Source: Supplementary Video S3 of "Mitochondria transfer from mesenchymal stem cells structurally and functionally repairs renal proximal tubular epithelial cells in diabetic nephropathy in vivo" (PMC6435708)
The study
The authors work on diabetic nephropathy. They ask whether mitochondria from bone marrow-derived mesenchymal stem cells (BM-MSCs) can reach renal proximal tubular epithelial cells (PTECs), and what they do there, in culture and in streptozotocin (STZ)-induced diabetic animals.

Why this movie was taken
To look at mitochondria alone, without the other activities of whole stem cells. Rat BM-MSCs were made to express DsRed2 in their mitochondria by lentivirus; the mitochondria were then isolated by centrifugation and added to primary PTECs from STZ-diabetic rats. No whole stem cells were added. Single panel: phase contrast (grey) shows the cells, and red is DsRed2, marking the isolated mitochondria. The PTECs themselves carry no fluorescent label. Filming started 12 h after the mitochondria were added, at 37 °C in 5% CO2. The printed clock counts from the start of filming and runs from 0 to about 10 h 20 min. Scale bar 50 µm. An arrow drawn by the authors (white in the frames, called yellow in the legend) tracks one isolated mitochondrial particle.

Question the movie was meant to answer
Where are the added mitochondria relative to the PTECs, and how does their position change over time?

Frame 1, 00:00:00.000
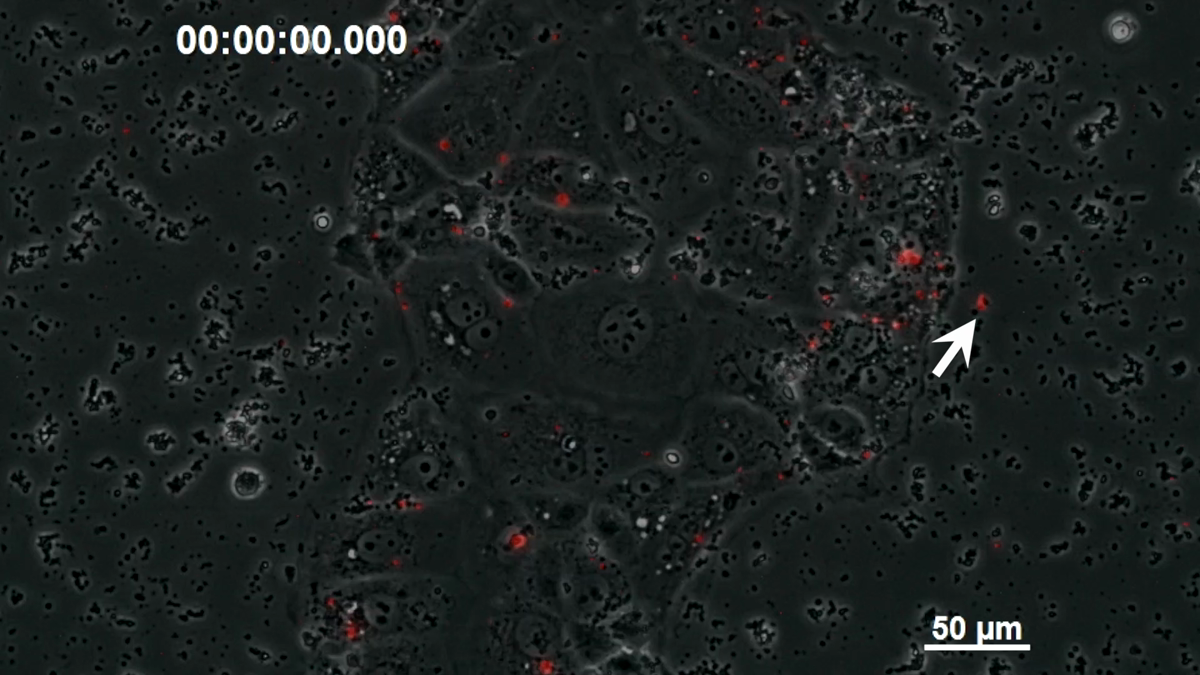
Proximal tubular epithelial cells from diabetic rats have grown into a cohesive island, flattened and joined edge to edge, with nuclei and nucleoli visible in several. In the kidney these cells reabsorb most of the filtered solute and retrieve filtered proteins by endocytosis, work that depends on abundant mitochondria; diabetes is known to damage those mitochondria. The experiment asks whether such cells can acquire stem-cell mitochondria directly, with no donor cell to build nanotubes or deliver vesicles.

Twelve hours after addition, association is already well advanced. Most DsRed2-bearing particles lie over the island or along its borders, especially in the granule-rich cells at its margin beside the arrow, while few lie on the bare substrate. The unlabelled dark granules littering that substrate are probably preparation residue or debris. The enrichment suggests the cells bind or collect the mitochondria, but a flat overlay cannot separate engulfed particles from those stuck to the apical surface.

The arrowed particle still sits outside, roughly 10 µm beyond the nearest cell's edge. At several micrometres across, it is probably a clump of mitochondria rather than one organelle. Its starting position makes it a useful test: any entry would have to happen on camera, through cell spreading, protrusive capture or drift.

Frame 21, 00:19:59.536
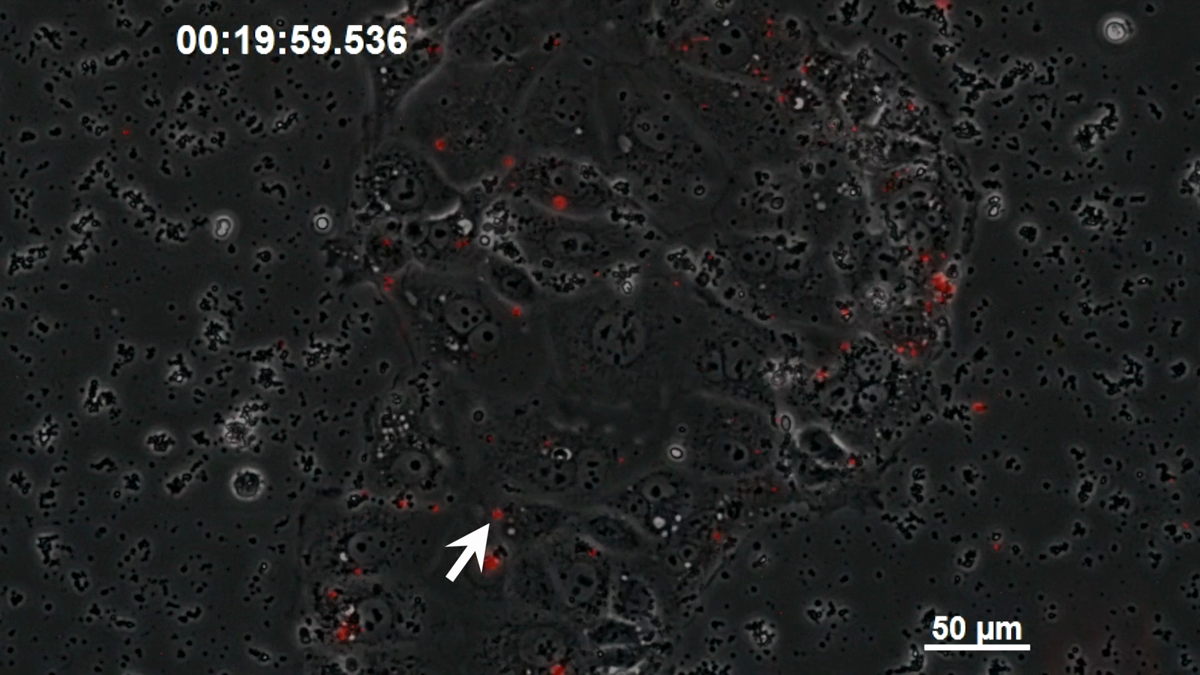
The tracked mitochondrial particle reaches the epithelium and appears to be caught there, probably by adhesion to the apical surface. Taking the authors' arrow as following one particle, it crosses the margin and several cells, covering roughly 130 µm in the first five minutes, then about 70 and 50 µm, then only about 6 µm.

Crossing cell boundaries at that pace argues against transport inside a single cell; more likely, medium currents carried it over the island. A second loose DsRed2 particle supports this: it drifts the same way across bare substrate. That particle is still moving at about 10 µm/min when the arrowed one almost stops, so local contact, rather than fading flow, probably held it. Arrest is not yet uptake.

The large DsRed2 cluster in the granule-rich margin cells moves only about 20 µm toward the cell edge over the same period, consistent with cell-associated material carried by cytoplasmic or membrane movement.

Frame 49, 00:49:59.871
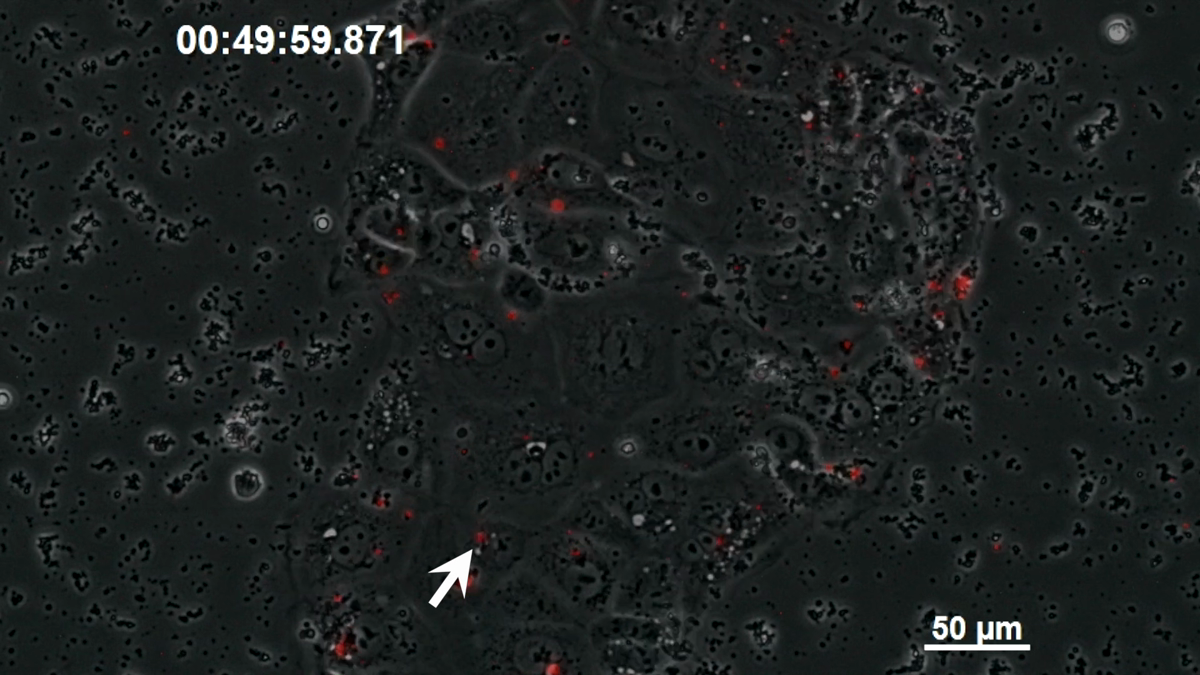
The tracked mitochondrial particle is now held by the epithelium and moves only as the cells move. Over 30 minutes it creeps about 14 µm, roughly 0.5 µm/min, compared with more than 10 µm/min during its arrival. A neighbouring DsRed2 cluster shifts by about the same distance and direction, and phase-bright granules stay beside the particle. This suggests they ride on or in the same cell as it migrates or remodels, while debris on the bare substrate stays put.

The second loose DsRed2 particle repeats the sequence. It drifts about 50 µm to the far margin of the island in five minutes, then slows sharply among the edge cells. A rounded, unlabelled body over the substrate appears to keep drifting the same way, so the medium is probably still flowing. That strengthens the case for adhesion.

The granule-rich margin cluster moves about 10 µm outward as its cell edge advances, as expected for cell-bound cargo. Joint movement still fits either surface attachment or engulfment.

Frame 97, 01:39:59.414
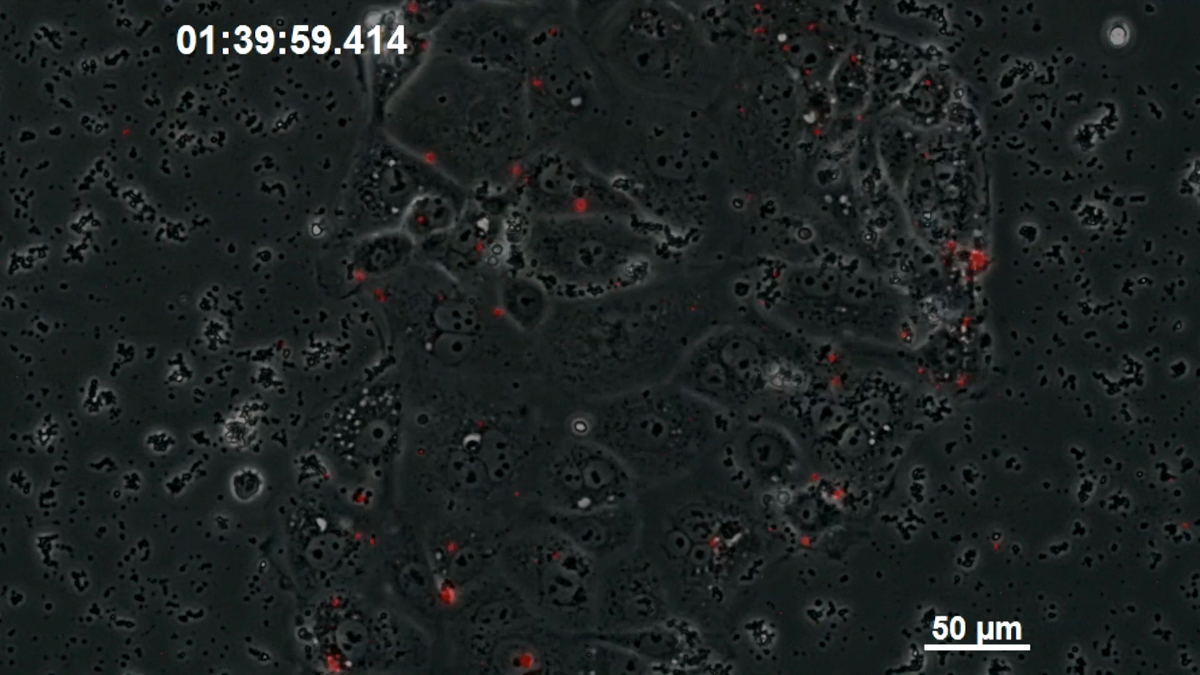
The captured mitochondria stay with the epithelium while the cells beneath them rearrange. The tracked particle creeps about 14 µm in 50 minutes, and the large DsRed2 cluster beside it keeps pace; the arrow is gone by 1:20, but the particle is still there. Nearby, a multinucleated cell glides about 30 µm toward the same side of the island, carrying its phase-bright inclusion and a DsRed2 spot next to it. Shared direction suggests collective migration, with mitochondria as passengers.

In a granule-rich cell farther inside the island, DsRed2 stays among phase-bright vesicles that draw together beside the nuclei. That position fits endocytosed material better than surface debris, though the overlay does not prove uptake.

The margin cluster again moves outward with its spreading cell edge.

One large central cell loses its distinct nuclear outline and nucleoli between about 1:20 and 1:30 while neighbouring nuclei remain sharp. This may be nuclear envelope breakdown at mitotic entry; a later division would confirm it.

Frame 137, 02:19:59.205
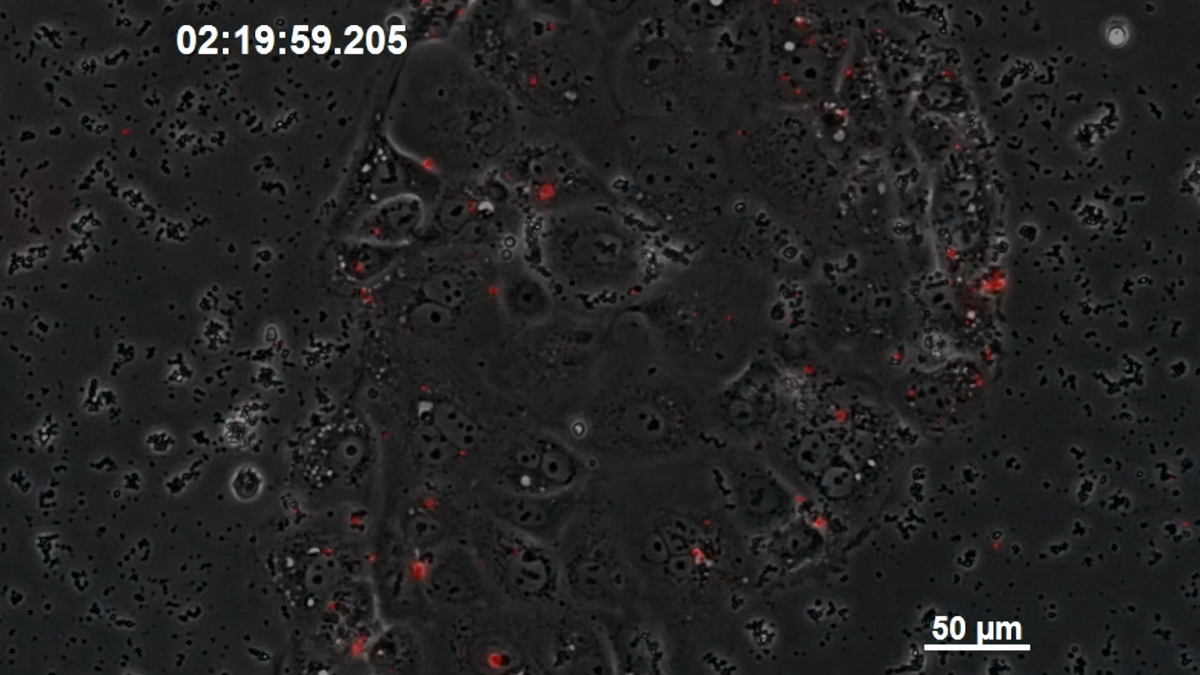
The large central cell that lost its nuclear outline now divides, and abnormally. Condensed chromosomes form a dark, branched plate by 1:45; by 1:55 they have parted into four masses rather than two, as on a multipolar spindle. Its nucleus was unusually large, so it was probably polyploid, with extra centrosomes. A furrow follows, and by 2:20 just two pale, granular daughters flank a bright cleft, so each has probably received two of the masses. A small DsRed2 spot on this cell shifts about 18 µm with one daughter, which suggests that attached or engulfed mitochondria can be inherited at division.

The island is also spreading, with mitochondria as passengers. The margin cluster moves about 12 µm outward with its cells, while the tracked particle moves about 23 µm the opposite way beside one nucleus, and the large cluster near it about 18 µm, also toward a free edge. Flow would push all in one direction, so cell movement explains this better.

One loose DsRed2 particle still sweeps across bare substrate around 1:45–1:50 at well over 10 µm/min, so the medium is probably still flowing while the captured material holds fast.

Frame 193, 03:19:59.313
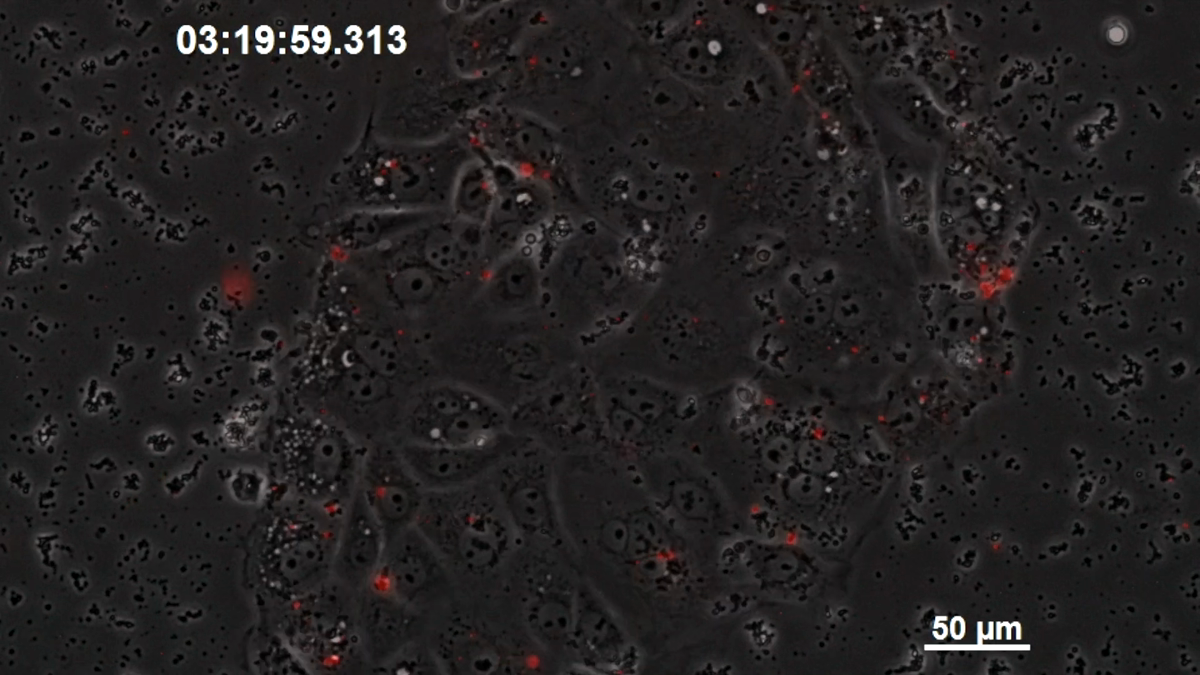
The epithelium keeps its captured mitochondria, while passage over it does not guarantee capture. One DsRed2 particle apparently sweeps right across the island between 2:55 and 3:05 at over 20 µm/min without stopping, and a blurred one, probably suspended above the focal plane, now lies just outside. The tracked particle moves about 24 µm toward the free edge, close beside the same nucleus, and the large cluster near its landing site moves about 18 µm. Farther inside, another cluster travels about 16 µm alongside its cell's paired nuclei and loosens into a short streak, as expected for cargo inside or firmly bound to that cell.

Cells at this same advancing edge gain many phase-bright vesicles. They are crossing debris-strewn substrate, so active engulfment is plausible, though stress vacuolation could look similar. Most vesicles lack DsRed2.

The first division has relaxed into two flattened daughters with speckled centres, probably re-forming nuclei, and the small DsRed2 spot remains with one. A neighbouring cell now enters mitosis: its nuclear outline is lost by 3:05, a chromosome plate shows at about 3:10, and two plates have parted by 3:20, an ordinary bipolar anaphase.

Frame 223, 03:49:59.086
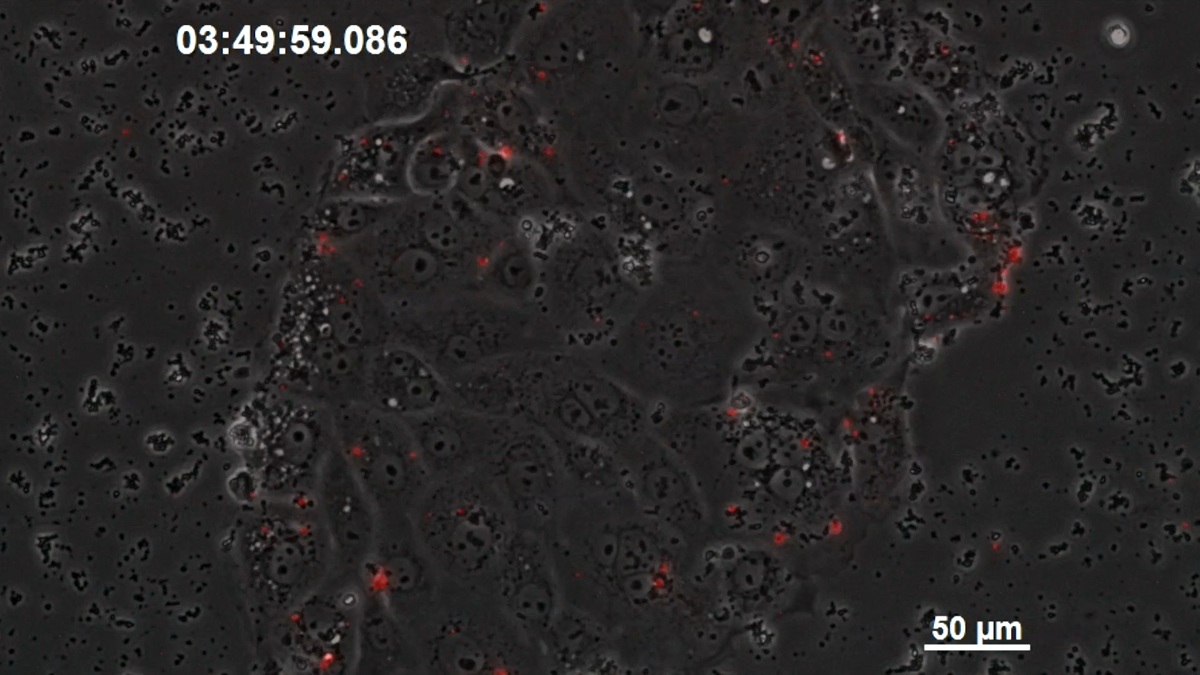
The epithelium catches another DsRed2 particle while pulling already-held mitochondria away from ground it is giving up. The new particle drifts in across bare substrate, covering about 30, then 80 µm in successive five-minute steps, then about 20, and barely moves after reaching the island's thin margin at 3:45. This repeats the earlier arrest, so adhesion at first contact remains the likeliest explanation.

Just above that site, neighbouring margin cells draw apart and a bare notch opens between them, probably as cell edges contract or detach. Their DsRed2 spots withdraw with them, so these mitochondria are bound to or inside the cells. The vacated ground is strikingly free of debris, although part of it was littered before the cells spread over it: direct evidence that cells gather material from the substrate, though not that they engulf it.

The second mitotic cell completes its division: one half is rounded and bright-edged around dark chromatin at 3:30, then flattens by about 3:50. The tracked particle moves another 22 µm beside its nucleus toward the opposite margin. The granule-rich margin cluster strings out along its cell edge.

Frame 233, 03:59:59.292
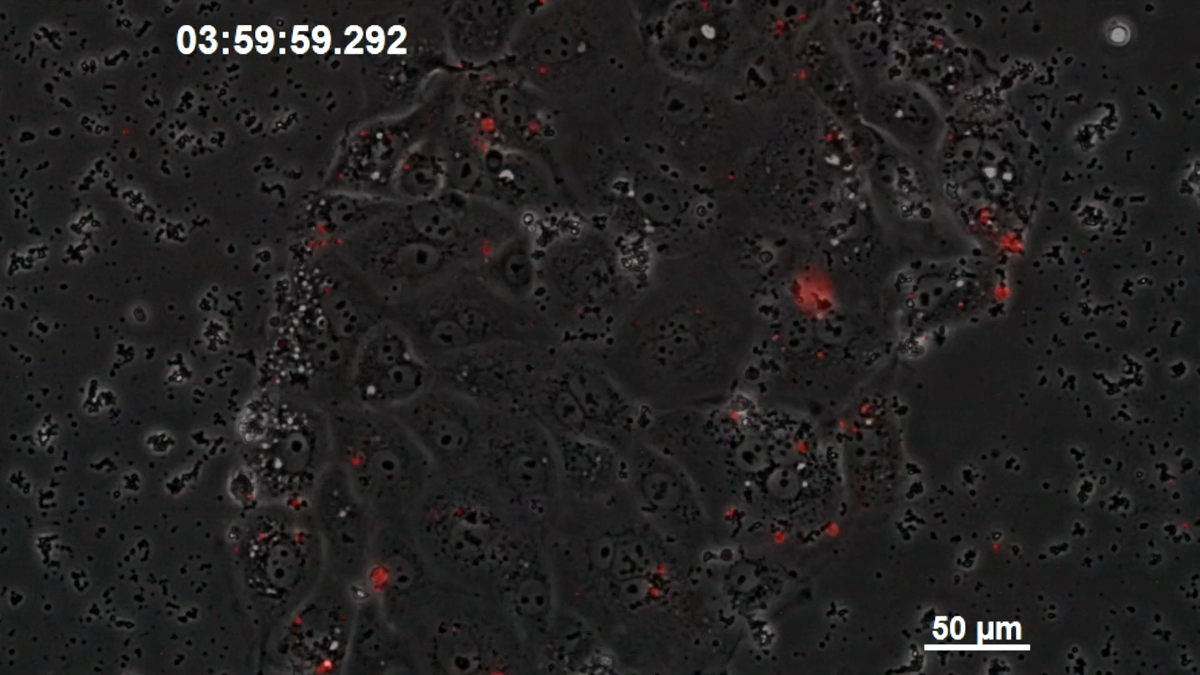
The medium delivers more mitochondria, but the new arrival is not yet evidence of capture. A blurred DsRed2-bearing body, roughly 20 µm across, lies over interior cells at 4:00, having been absent five minutes earlier. Nuclei and granules around it stay sharp, so it is probably an aggregate suspended above the focal plane. Only later arrest and a shared path with a cell would indicate attachment.

Another large cluster, in crowded cells near a different stretch of free edge, moves about 15 µm, mostly in the second five minutes, and a smaller DsRed2 spot beside it keeps pace. The neighbouring phase-bright inclusion shifts only about 5 µm, so the cells here do not move as one rigid sheet; local remodelling, intracellular transport or movement on the membrane could separate them. The tracked particle and the large cluster near its landing site pause over the same ten minutes, moving under 5 µm, which fits cargo obeying each cell's own movement rather than a common flow.

The particle arrested at the thin margin at 3:45 has hardly moved in 15 minutes, strengthening the case for firm adhesion there.

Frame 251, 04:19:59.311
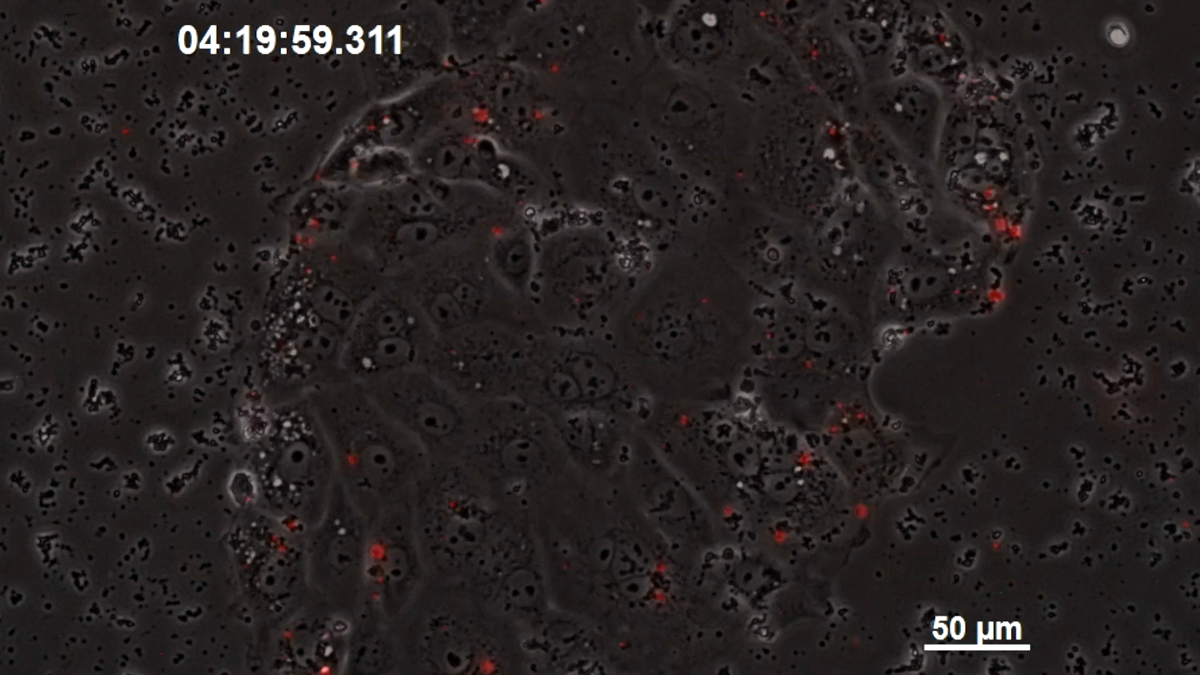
The epithelium is remodelling its notched margin, and the mitochondria it holds travel with it. By 4:10 a smooth, bright, concave edge spans the gap between the two separating margin cells, as expected for a tensed actin arc strung between adhesion points. From about 4:10 the cell below the notch flattens and pushes a thin lamella out over the substrate, probably by actin-driven protrusion.

The DsRed2 particle arrested here at 3:45 barely moves until 4:10, then shifts about 16 µm outward over ten minutes, along with this spreading. That timing argues for attachment to the cell rather than to the dish, though it could still lie outside the membrane.

The blurred aggregate over the interior at 4:00 was not captured: it is gone by 4:05. A DsRed2 clump then crosses bare substrate beyond the opposite margin at about 14 µm/min and leaves. To be the same body it would have had to cover over 300 µm in five minutes, faster than any drift followed so far, so it is more likely another. Passing over cells is therefore not enough; retention probably requires contact and adhesion.

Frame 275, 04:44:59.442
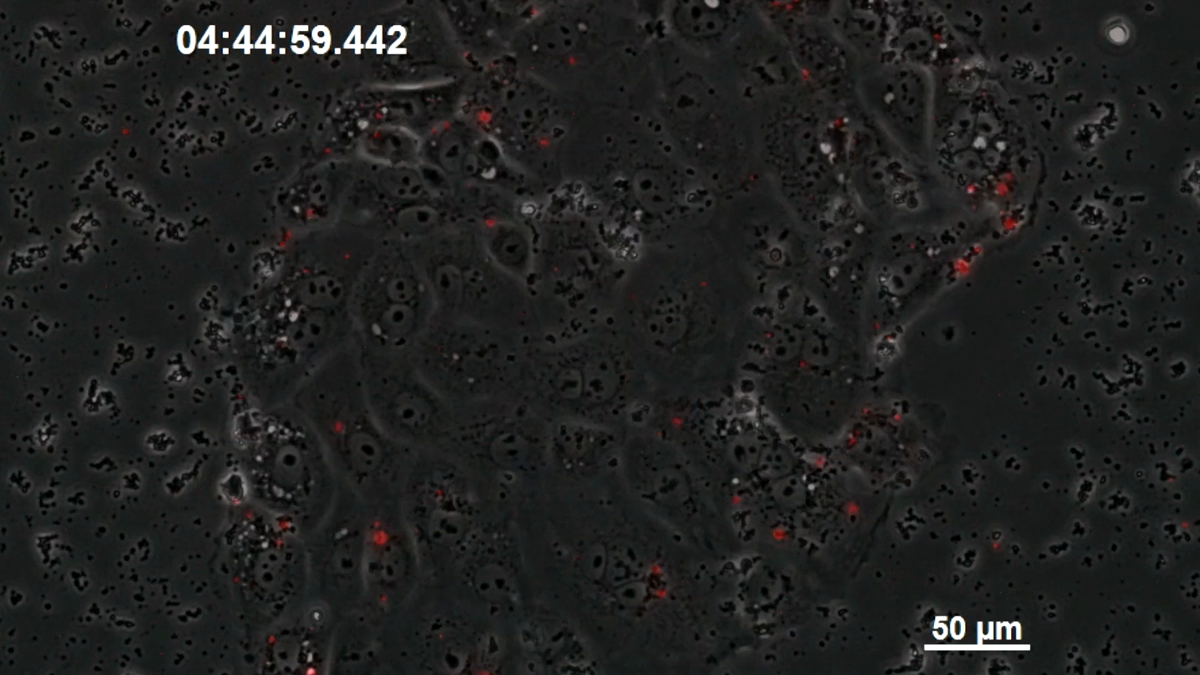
The epithelium pulls in one side of its notched margin, which tests how firmly the mitochondria are held. The upper margin cell loses its protruding corner and its edge straightens, probably because adhesions there release under actomyosin tension. The DsRed2 cluster at that corner withdraws with the edge, about 20 µm in 25 minutes. A dark debris clump that lay along the same edge is left behind on bare ground, so not everything touching the margin is drawn in, and a DsRed2 particle stuck to the dish farther out does not move at all. The cluster is therefore bound to or inside the cell rather than to the dish.

Below the notch, the bright arc fades by about 4:30, perhaps as tension relaxes or thin lamella fills it, and the neighbouring cell's DsRed2 spots shift outward as they spread around its granular body. The particle arrested there at 3:45 moves only a few micrometres. The tracked particle moves about 17 µm, still beside its nucleus.

A rounded DsRed2-bearing body crosses from bare substrate to the island's margin at over 20 µm/min between 4:25 and 4:30, then is gone by 4:35, another arrival without visible capture.

